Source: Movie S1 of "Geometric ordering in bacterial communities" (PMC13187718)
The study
The authors inoculate bacteria at chosen positions, film the populations over hours, and compare their layout with a computer simulation that uses geometric rules only, without chemotaxis, nutrients or signalling.

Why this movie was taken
It is the basic case, with three inocula of one swimming strain, Vibrio cholerae ZWU0020, placed in a triangle on 0.2% agar, which permits flagellar swimming, at 30 °C. Left: greyscale flatbed-scanner images of the petri dish; there is no fluorescent marker, and bacteria appear lighter than the dark agar. The bright curved rim is the dish wall. Right: the simulation started from the same arrangement; blue, orange and green each mark one simulated population, and the black ring is the simulated dish wall. Colours do not denote different strains. The movie covers 14 h; plates were scanned every 20 min. No clock is printed. Scale bar (left) 1 cm; the text gives 4 cm separations, though the bar suggests wider spacing.

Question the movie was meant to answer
How does the shape and extent of each population change over time, and how does the simulation compare with the plate?

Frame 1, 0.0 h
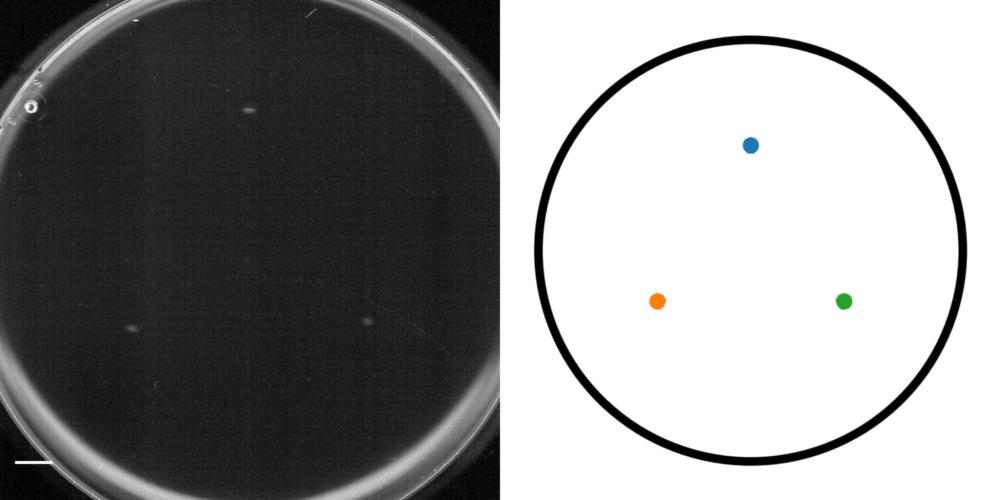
Three founding populations of one Vibrio cholerae strain sit in nearly empty soft agar, with no sign yet of spread. On the plate each is a small, faint patch, pale because packed cells scatter light; sparse swimmers beyond it could escape detection. Broad untouched agar separates the three from each other and from the wall.

From other work, V. cholerae is a curved rod driven by a single polar, sodium-powered flagellum, and ZWU0020 is a highly motile zebrafish gut isolate. At 0.2%, agar is a water-filled mesh through which such cells can swim, reorienting to escape dead ends. Expansion in soft agar normally couples division to motility: growing cells deplete nutrients, and chemotaxis up the resulting gradient carries a front outward faster than undirected swimming would.

The experiment asks what happens when such fronts approach siblings or a wall: merge, deform or stop. Because the strain is the same, genetic differences should not bias the outcome. The simulation begins with three equal discs in the same triangle, its labels marking only place of origin. It has geometric rules but no nutrients, chemotaxis or signalling, so agreement would show that geometry suffices to reproduce the layout, not that those processes are absent from the living cells.

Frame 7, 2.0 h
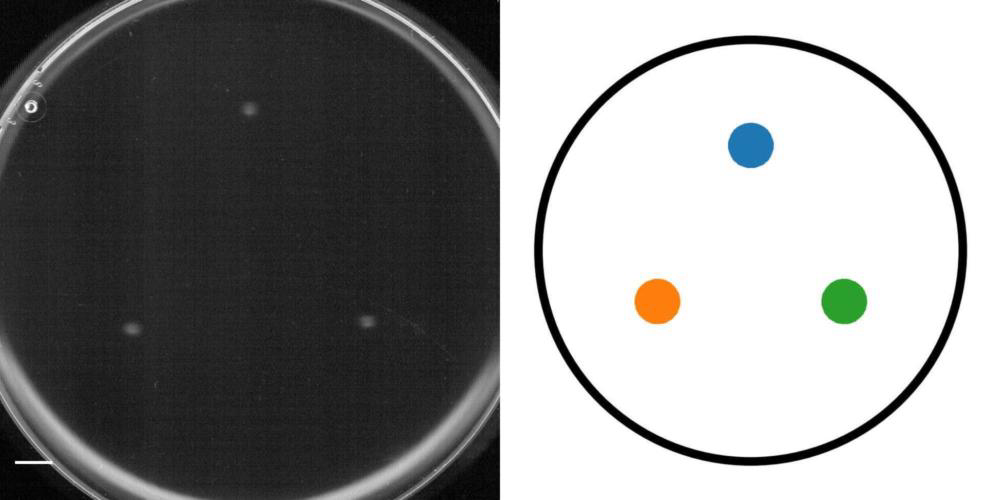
The three populations are multiplying in place but have hardly begun to invade the agar. Each stays at its inoculation site and becomes rounder, and between the second scan and 2 h its scattering above the agar background roughly doubles, while it remains only a few millimetres across. That is consistent with about one or two doublings, so division is probably raising local density faster than swimmers are carrying biomass outward. In the last scans, from about 1.7 to 2 h, a faint fringe starts to appear around each patch. The top patch loses its streaked look within the first 20 minutes, which more likely reflects the inoculum soaking in than growth.

A delay like this is expected if cells must adapt, multiply and deplete nutrients locally before a gradient is steep enough to guide a chemotactic front. Sparse swimmers below the scanner's detection limit could also make the delay look longer than it is.

The simulated discs show no such delay: they widen at a roughly steady pace to nearly three times their starting diameter. Here the model departs from the plate in timing, while both keep compact, separate populations. None has met a neighbour or the wall, so the geometric rules for contact remain untested.

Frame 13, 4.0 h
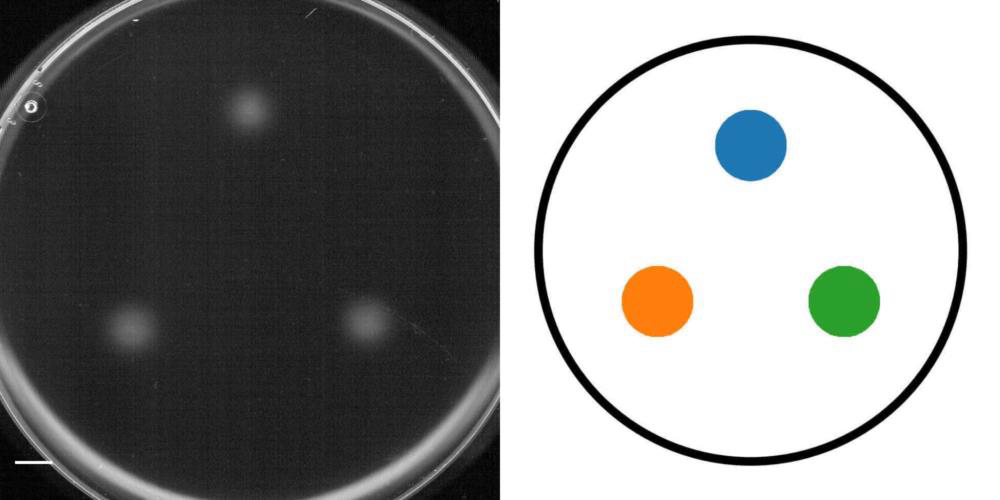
The populations have left their lag and are now invading the agar: from about 2 h each widens at every scan, going from a few millimetres to roughly 1.2 cm across at half brightness by 4 h, with a faint fringe reaching about 1.8 cm. Division must be feeding this spread, because swimming alone would thin the cells and dim the centre, yet the centres brighten while the area grows at least tenfold. Total scattering rises about ninefold, which implies roughly three doublings in two hours, plausible for V. cholerae at 30 °C, though scattering is only a rough measure of cell number.

Each population is brightest in its middle and fades gradually outward, with no dense ring at its edge. A chemotactic band may still be forming, or be too sparse to resolve; growth plus undirected swimming could also give this profile. All three stay round and centred, showing no visible bias toward siblings or wall.

The simulated discs keep widening steadily. Relative to spacing, the plate now expands at a similar rate but remains behind, and real edges are diffuse where simulated ones are sharp.

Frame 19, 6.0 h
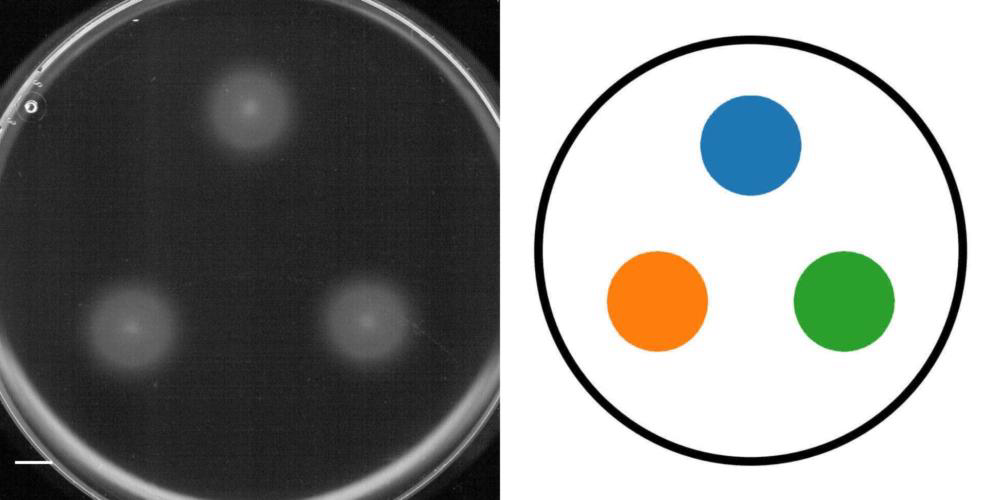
The populations have shifted from a peaked mound to a spreading front with a filled interior. Each widens steadily, from about 1.2 to 2.4 cm across at half brightness, so its edge advances roughly 3.2 mm/h. Behind that edge, the gradual fade seen at 4 h has flattened into a broad, fairly even plateau with a steeper shoulder. The core brightens by only about a quarter as the area roughly quadruples, and total scattering now doubles about once an hour, more slowly than before. Net growth in the interior has probably slowed as nutrients or oxygen run down, while cells entering fresh agar keep dividing.

A small bright spot remains at each inoculation site, perhaps founders and descendants that stayed put.

A steady advance is expected of a growth-fed travelling front rather than swimming alone, which should slow. It could be chemotactic, but growth plus undirected swimming can also sustain it, and no dense outer band is visible.

All three remain round and separate. Relative to spacing, the simulated discs now expand slightly more slowly than the plate, so the plate's deficit from its late start begins to shrink.

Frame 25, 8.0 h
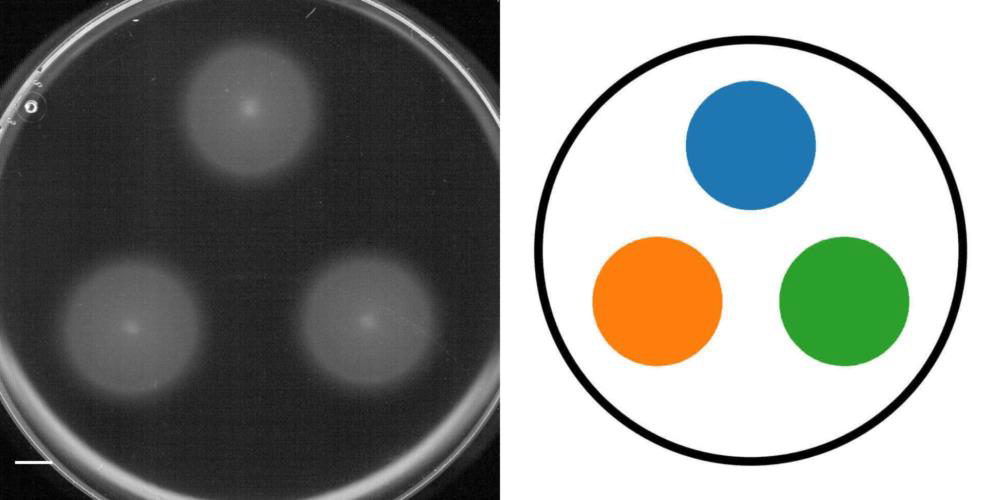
The populations now advance as established travelling fronts, each widening from about 2.4 to 3.8 cm, so its edge moves about 3.5 mm/h, much as it did from 5 to 6 h. A nearly constant speed, with growth and motility in balance at the edge, is what a travelling front should show.

This speed helps separate mechanisms. With a doubling time of roughly half an hour, growth plus undirected swimming would need a diffusivity of about 600 µm²/s, high for cells repeatedly trapped in agar. In other work this strain lacking the chemotaxis kinase gene cheA2 grew normally and swam at normal speed but failed to chemotax in 0.2% swim agar [PMC7112236]. Chemotaxis therefore probably contributes here, even without a visible outer band, although that mutant rarely turns and may simply jam in the mesh. Behind the edge, the even plateau extends with only slight brightening, consistent with fronts leaving cells at a density capped by local nutrients or oxygen.

Each population remains round, with siblings still over 2 cm apart, so no long-range avoidance or attraction is evident. Relative to spacing, the plate is catching up with the steadily widening simulated discs; both remain uncontacted.

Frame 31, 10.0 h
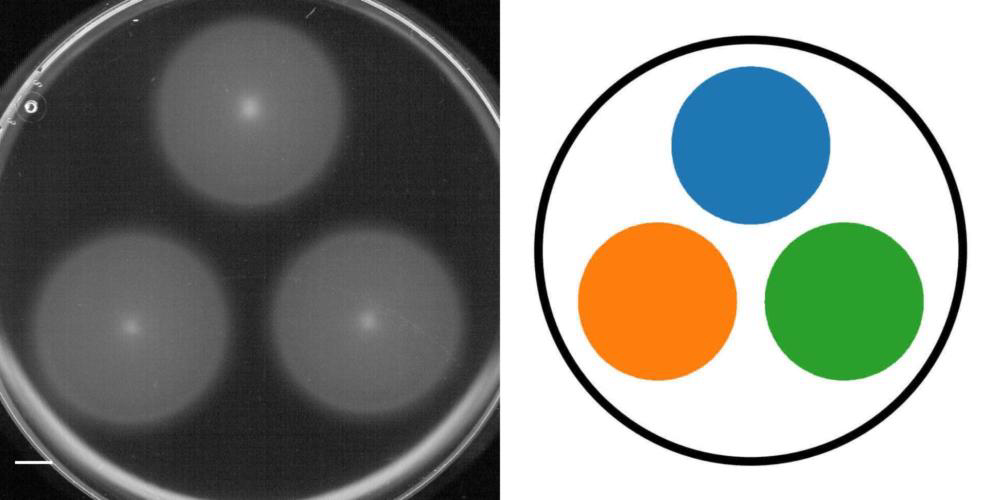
The three fronts are still advancing independently at a steady pace. Each population widens from about 3.8 to 5.4 cm, which looks faster than before, but the excess comes from a single step between 8.3 and 8.7 h, when all three edges move about 2.3 mm instead of the usual 1.1 to 1.2 mm. A simultaneous doubling for one interval, with normal steps on either side, probably means one scan is missing, not that the cells sped up. Without it the edge covers about 3.3 mm/h, so swimming and growth at the front seem to have reached a steady balance.

Siblings are now little more than 1 cm apart, yet facing edges have advanced at least as far as outward ones and each population remains round. That fits short-range interaction: at this speed, small nutrients diffuse too slowly for depletion to reach more than about a millimetre ahead. Interior brightness remains nearly level, but the inoculation spots brighten in all three populations, most at the top one, probably from cells accumulating or growing in place.

Relative to spacing, the plate has almost caught the simulation (diameter about 0.80 versus 0.86). Contact with neighbours or wall remains untested in both.

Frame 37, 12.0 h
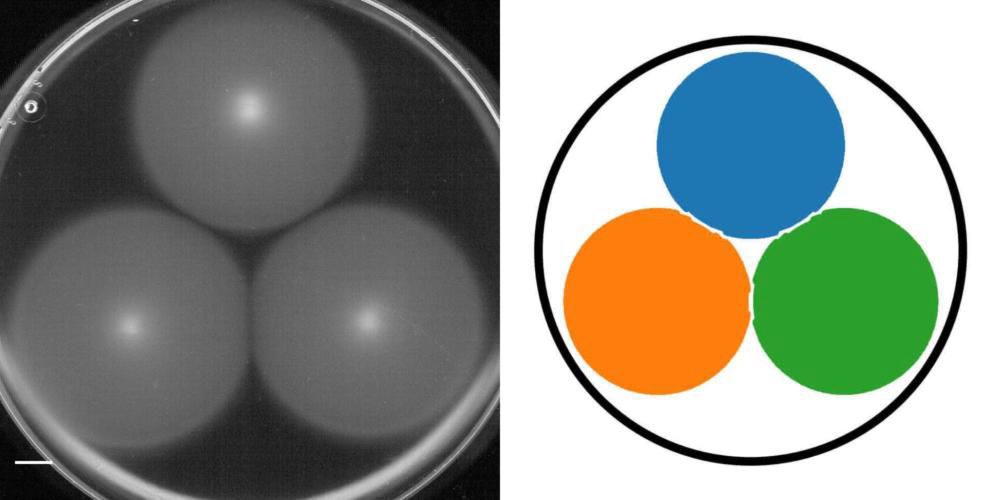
The populations have begun to meet, and their facing fronts are starting to be checked. Until about 11.3 h facing edges keep pace with free ones, so nothing slows them at a distance. Between the lower pair the gap then narrows to a seam that is dimmer than its surroundings but no longer empty: it reaches about 60% of the neighbouring brightness by 11.7 h and two-thirds by 12 h, as both edges flatten along it. Similar seams below the top population reach about half. This is less than two unhindered fronts overlapping would give. Free edges keep moving at about 3.3 mm/h.

A local check suggests that each front has consumed the nutrients its sibling needs, removing both the fuel for growth and any attractant gradient leading across. Other causes are known between clonal siblings: compressed agar has been proposed in Pseudomonas putida [PMC5025637], and quorum sensing is required in Helicobacter pylori [PMC12114501]. Killing is less likely between siblings that share immunity.

Meanwhile all three centres brighten and their halos broaden, so biomass is probably still building there.

Relative to spacing, plate and simulation now match (diameter about 1.0). The model also forms narrow boundaries, but its top disc meets the lower pair first, following its slightly different triangle.

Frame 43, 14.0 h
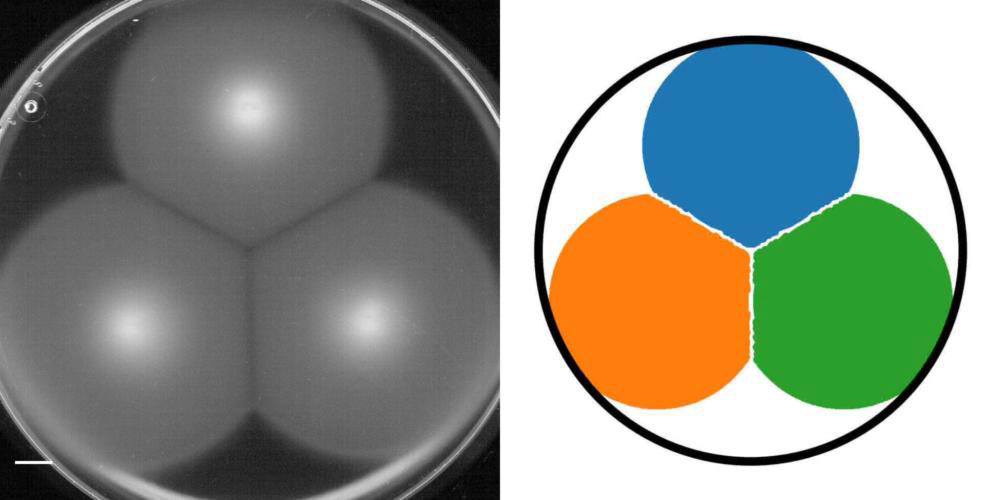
The three populations have partitioned the agar into territories, each front halted where it met a sibling. The central gap closes by about 13 to 13.3 h, leaving three straight seams that meet at a point nearly equidistant from the inoculation sites. That is expected when fronts start together, move at equal speed and stop on contact. Free edges stay rounded and advance at about 3.2 mm/h, so the arrest remains local.

The seams fill substantially, then stop: they rise to about 70 to 75% of the neighbouring brightness by 13 h and change little afterwards, leaving shallow dips about 4 to 5 mm wide. Free fronts at the same distance from their origins reach full plateau, so growth at the seams is curtailed. Continued free swimming should flatten such a dip within hours, so cells nearby have probably slowed or have no gradient drawing them on; mutual nutrient depletion fits, but inhibition or compressed agar is not excluded. Unlabelled siblings cannot show whether some cells crossed.

The centres brighten sharply and their halos widen, probably from local growth or aggregation, which the uniform simulated discs lack.

The simulation reproduces the three-way partition and relative diameter (about 1.17). Its discs also flatten against the wall, a contact the cropped, glare-obscured plate shows less clearly. Geometry predicts the boundaries, but not what stops the cells.

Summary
Three populations of one Vibrio cholerae strain turned local nutrients into swimming descendants, spread outward as growth-fed fronts, and divided the dish between them. For about 2 h they stayed at their inoculation sites, where scattering roughly doubled, probably adapting and multiplying. By 4 h they were round, diffuse mounds. From about 5 h to the end each front advanced steadily at 3.2 to 3.5 mm/h by the scale bar, and by 6 to 8 h had an even interior behind it. The level plateau suggests that nutrients or oxygen capped cell density. Chemotaxis probably helped, as a cheA2 mutant of this strain fails to chemotax in 0.2% swim agar [PMC7112236], but no chemotactic band was visible; the spacing given in the text would reduce the speeds by about 40%. The populations stayed round to 10 h, with siblings about 1 cm apart, and facing edges kept pace with free ones to about 11.3 h. By 11.7 to 12 h facing fronts flattened while free edges kept moving, and by about 13.3 h three partly filled seams met centrally. From 10 h, and strongly by 14 h, the centres became denser or more scattering.

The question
Each population changed from a small patch to an expanding disc (4 to 10 h), then to a territory with straight inner borders and a rounded free edge (14 h). The movie answers this clearly for the plate's layout. The comparison is only partly answered. The simulation reproduces the disc shapes and three-way partition, but not the initial lag: diameter relative to spacing, at half brightness, is about 0.17 on the plate versus 0.39 at 4 h, 0.80 versus 0.86 at 10 h, and nearly equal at 14 h. It also lacks diffuse edges, bright centres and partly filled seams. Simulated discs flatten at the wall by 14 h; cropping and glare obscure that contact on the plate. One double-sized step in all three populations between 8.3 and 8.7 h probably marks a missing scan, so later plate times may be about 20 min too early. One plate cannot show reproducibility.

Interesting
First, the centres brighten long after the fronts have left, with widening halos, in all three populations. Late growth, aggregation or surface biofilm could do this. I am confident of the brightening, not its cause. Viable counts from cored agar, depth-resolved microscopy and a biofilm-deficient mutant would separate these.

Second, seams between siblings fill to about three-quarters of the neighbouring brightness and then stop, without earlier slowing at a distance. Nutrient depletion with loss of the attractant gradient is my leading guess, with moderate confidence. Between clonal siblings of other species, agar compression has been proposed [PMC5025637] and a quorum-sensing requirement found [PMC12114501], so mechanics or a secreted signal remain possible. Adding nutrients at a seam, testing spent agar for inhibition, and tracking labelled cells for motility and crossing would discriminate.

Third, the fronts run steadily without a dense outer band, although a companion plate of Plesiomonas and Aeromonas in this study shows one inside the Plesiomonas edge. The band may be absent here, or blurred in the front's diffuse edge; my confidence in chemotaxis as the driver is only moderate. Microscopy of the front, and non-chemotactic mutants that still turn while swimming, would test this.

